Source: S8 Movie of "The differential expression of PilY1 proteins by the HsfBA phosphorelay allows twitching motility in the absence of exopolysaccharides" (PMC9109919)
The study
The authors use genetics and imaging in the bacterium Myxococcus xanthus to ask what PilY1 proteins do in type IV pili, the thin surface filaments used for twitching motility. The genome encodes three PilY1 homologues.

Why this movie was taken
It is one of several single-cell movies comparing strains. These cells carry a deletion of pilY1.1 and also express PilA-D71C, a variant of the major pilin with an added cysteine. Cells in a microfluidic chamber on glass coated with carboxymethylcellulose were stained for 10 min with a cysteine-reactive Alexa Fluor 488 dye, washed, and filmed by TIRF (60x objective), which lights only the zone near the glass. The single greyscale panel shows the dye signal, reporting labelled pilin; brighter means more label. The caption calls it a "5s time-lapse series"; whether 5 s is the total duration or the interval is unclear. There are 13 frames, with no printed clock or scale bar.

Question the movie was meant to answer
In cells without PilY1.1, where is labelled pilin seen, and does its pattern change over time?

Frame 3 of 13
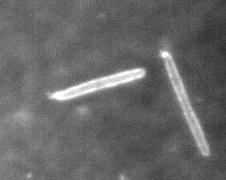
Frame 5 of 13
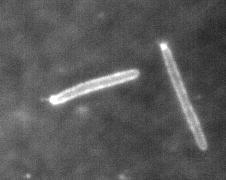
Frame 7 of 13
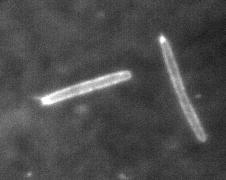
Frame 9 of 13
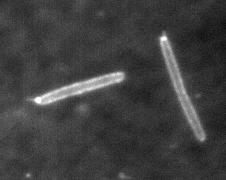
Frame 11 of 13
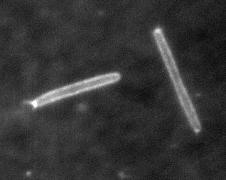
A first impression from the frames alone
A long-lived probable pilus is carried forward at nearly constant length. Seen: from about frame 4 to 11 a thin labelled streak projects from one side of the leading pole. Its free end travels with the cell and its length barely changes, while the cell advances by a distance comparable to or longer than the streak. Known: in the standard twitching model the tip sticks and the cell closes in on it, so the filament should shorten. Inference: without PilY1.1 some pili may assemble but neither stick nor retract promptly, as expected if a tip adhesin or priming factor is missing; other unseen pili would then supply the pull. It could also be a bundle, a stalled pilus or non-pilus surface material.

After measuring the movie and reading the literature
A short pilus-like streak rides one moving cell
In one of two filmed Myxococcus cells lacking PilY1.1, a short labelled streak at the front end looks nearly the same length in eight successive frames and moves forward with the cell instead of staying fixed to the glass, but whether it is one pilus, and whether the missing protein matters, is untested.

Two things must come first. The film has no frames between those shown, so no test can say that the streak is one filament. And it is one cell of two, so no test here can say that loss of PilY1.1 caused it.

Type IV pili are usually pictured as grappling hooks: the tip sticks, the filament shortens, the cell closes in. The first reader saw a streak that did not shorten. As a description, this holds. The streak leaves the upper corner of the left cell's leading pole in eight of eight frames, 4-11. Its traced length is 10.75 px, SD 0.97, including pole taper, and its tip moved 21 px while the cell moved 22. In the direction of travel, a tip fixed to the glass leaves 7.27 px of error and a tip fixed to the cell 0.72. Debris does not advance with the cell.

Several measurements are weaker. Across the direction of travel the two models are hardly separated, and single steps of tip and cell agree only to about 2.5 px. One profile measure loses the streak in frame 11, and its frame-to-frame correlation is as high in nearly still cells of other strains.

Filament lengths that change can be seen in this material: one wild-type cell in S7 gave 2 to 25 px. But that trace was seeded by hand and the cell is about three times faster. Its tips were not simply fixed to the glass either, and another wild-type cell has an unmeasured side spike for a few frames. So wild type is not shown to lack carried filaments.

My reading, at about even odds, is an idle pilus or small bundle carried along. Repeated short pili from one site, or a non-pilus projection of the pole, remain possible.

The proposed cause is unsupported. The other DpilY1.1 cell varies from frame to frame, and the one in Fig 6C has transient filaments. Unseen pulling pili are not required: the strain table lists no gliding mutation, though this surface permits twitching.

The paper says only that fibres extend and retract as in wild type. The nearest opened paper uses the same label and surface in wild type and describes pulling pili; another proposes that some binding events give no force. What is left as new is one measured instance. Blind scoring at sub-second intervals in speed-matched cells would settle it.

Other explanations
1) A series of short pili from one site, each caught at a similar length (about 25%). For: interval may be 5 s, and the paper says fibres extend and retract; the carried-model fit cannot tell this from a single filament; single steps scatter by about 2.5 px. Against: same angle and length SD under 1 px.
2) Non-pilus projection: drawn-out pole, slime, shed labelled pili or debris on the pole (about 20%). For: tapered, concave pole outline and a similar projection from frame 1; contrast merges smoothly with the pole in several frames. Against: distinct distal maximum in frames 4-5; gone in frame 12, with a faint streak on the other side in frame 13.
3) Drift, halo or fixed haze (about 5%). For: haze lies ahead of the cell and spoiled the contour trace. Against: haze and debris do not advance in x with the cell; the streak is one-sided.
4) Gliding instead of other pili moves the cell: the strain table lists no gliding mutation for EM916 or EM918, though CMC permits single-cell twitching. Untested; compatible with the best explanation, and it removes the need for unseen pulling pili.
5) Slow cells simply show slower pilus turnover: speed and strain are mixed. Untested.

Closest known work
Nearest: PMC7668184 (opened). Same: PilA-D71C label, CMC surface, TIRF; wild-type pili at the leading pole extend, retract and propel the cell. Differs: the passages read report no filament carried at constant length. What is left as new: one measured instance, in one DpilY1.1 cell, of a streak tip that moves with the cell.
PMC4731782 (opened): hypothesises that not all pilus-EPS binding events lead to retraction and force. Same: idea of non-productive pili. Differs: tracks cells, not pili.
PMC12691611 (opened): PilA W146A pili extend and retract but bind EPS poorly and give no S-motility. Differs: major pilin, no carried pilus in passages read.
PMC7541494 (opened): PilY1/minor pilins as priming, tip and cork complex; cluster 1 or 3 suffices. No live filament tracking in passages read.
PMC13190605 (opened): PilY1.1 as suggested EPS binder. PMC13584747 (opened): PilU retraction motor, cell tracking. PMC8833165 (abstract only): calcium and TfcP needed for PilY1.1 complex. All were read as passages, not in full.

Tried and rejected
Contour tip tracing: failed after frame 9 on background haze; its frame 4-9 values are kept and reported. Ridge trace: follows haze in frames 12-13, not used there. Pole-profile correlation: not specific; high for nearly still cells in S9/S10, and the trace labelled pilT_lowR locked on the wrong cell. WT_mid profile is contaminated at its edges by the touching neighbour. Spot finder in S7 jumped to the cell pole in frames 11 and 13, so only frames 5-10 and 12 show the spot as fixed. Bleaching is strong (median 118 to 37), so intensities were scaled to body level. Not run: tracing of the upper and lower wild-type cells and of the second S8 cell with the ridge method; no tool calls were left for this.

